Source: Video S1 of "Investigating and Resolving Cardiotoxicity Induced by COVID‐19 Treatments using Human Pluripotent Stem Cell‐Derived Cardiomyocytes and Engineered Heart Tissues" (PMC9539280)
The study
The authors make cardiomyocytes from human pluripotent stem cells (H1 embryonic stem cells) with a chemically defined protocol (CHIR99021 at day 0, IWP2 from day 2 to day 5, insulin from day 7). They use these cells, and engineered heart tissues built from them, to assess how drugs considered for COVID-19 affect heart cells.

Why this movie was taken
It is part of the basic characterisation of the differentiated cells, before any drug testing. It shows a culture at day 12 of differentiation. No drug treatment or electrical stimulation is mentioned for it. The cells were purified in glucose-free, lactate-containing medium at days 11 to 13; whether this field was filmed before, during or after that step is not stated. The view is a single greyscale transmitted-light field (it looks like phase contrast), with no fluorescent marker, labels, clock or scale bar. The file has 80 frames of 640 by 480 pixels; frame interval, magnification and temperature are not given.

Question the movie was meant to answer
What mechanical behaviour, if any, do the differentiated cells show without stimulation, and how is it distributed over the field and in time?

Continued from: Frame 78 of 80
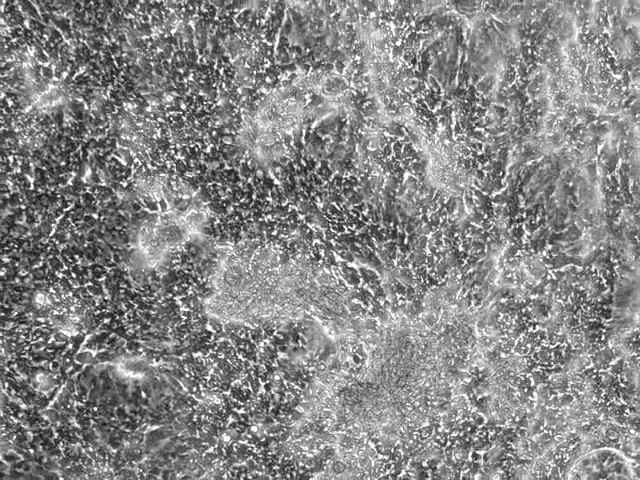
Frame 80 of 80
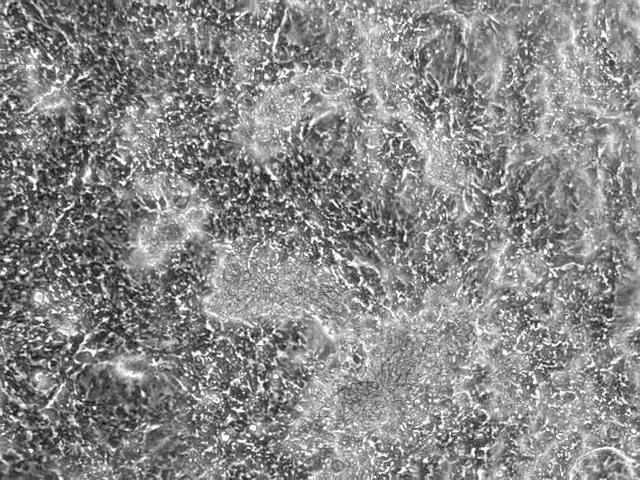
The sixth contraction is at its peak for the sheet as a whole, whose average area is at its smallest, but the left edge is already beginning to let go. The left-edge round cells move slightly outward and upward by frame 80, as at the start of each earlier recoil, probably as calcium begins to fall there. Round cells below the central patch drift left and slightly up, the path this region took at earlier peaks, and the central patch keeps its cell outlines. The movie ends before this release is complete.

Overall, these day-12 cells contract without stated stimulation, six times, about 14.6 frames apart and with no obvious missed beat. The period is the same across the field, and each beat travels: shortening starts below and right of the notch and reaches the upper left about six to seven frames later. One pacemaker rhythm spreading through gap junctions is the likeliest cause. Which cells pull and which are dragged, and how excitation travels, would need a myocyte marker plus calcium or voltage imaging; beats per minute would need the frame interval.

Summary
Day-12 cells from H1 stem cells form a confluent, uneven sheet that contracts without stated stimulation. In comparable cultures, an unstable resting potential, partly from low inward-rectifier potassium current, makes the cells fire spontaneously (PMC6990378); calcium then switches on actin–myosin shortening, and its removal lets stretched tissue recoil. Here only the mechanics are visible. The round cells at the left edge are drawn inward six times, reaching their inward limit near frames 5, 20, 34, 49, 64 and 78, and begin to return within a frame or two; the movie ends as the sixth release begins. Beats recur about every 14.6 frames, and the tissue's average area falls by about 5% in each.

Each beat travels. Shortening starts in the tissue below and right of the notch (fastest near frames 15, 29, 44, 59 and 73), passes through the central cobblestone patch one or two frames later, the upper-right patch after about three, the upper arc and left edge after about four, and the upper left after six to seven. The patches sharpen into cell outlines in the same order. Lasting migration is not needed to explain the movement.

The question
The movie answers this partly. Spontaneous, nearly regular contraction is clear: the left-edge cells are inward at frames 20 and 49 and outward at 43 and 57, and six strokes occur without an obvious missed beat. Motion reaches the whole field and shares one period, so independent islands are unlikely. It is not simultaneous: shortening crosses the field from the lower tissue right of the notch to the upper left, taking nearly half a cycle. The outer right edge turns only one or two frames before the left edge; the true lead is that of the lower tissue. The movie cannot show which cells generate force, how excitation travels, or the rate in beats per minute. It has no drug comparison.

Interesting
First, the travelling shortening repeats in every beat and does not simply fade with distance, which favours excitation passing between myocytes over passive drag alone. I am confident of the order but not of its cause. A human embryonic stem-cell-derived monolayer conducted at about 35 mm/s at day 18 (PMC5339708), so nearly half a cycle seems long unless the field is large or the beat fast. Uneven calcium release or adhesion may add delay: in spontaneous sheets, the order of contraction did not always follow that of excitation (PMC7511828), and rigid substrates with uneven adhesion gave complex, multiphasic contraction (PMC9299844). Calcium or voltage mapping, repeated with myosin blocked by blebbistatin, would separate these.

Second, the central cobblestone patch loses roughly 15–20% of its area in each beat, among the largest changes in the field. It may contain strongly contracting myocytes, or soft non-myocytes squeezed by their neighbours. The shrinkage is well supported; the identity is a guess. Cardiac troponin T, vimentin and E-cadherin staining of this field, with focal stacks, would help.

Third, cells above the notch form their sharpest streaks as the tissue below starts each beat, then round into a mesh within about three frames, as their own area falls. They are probably stretched by their neighbours before they contract themselves. My confidence is moderate. Local laser cutting, traction-force mapping and calcium imaging could test it.

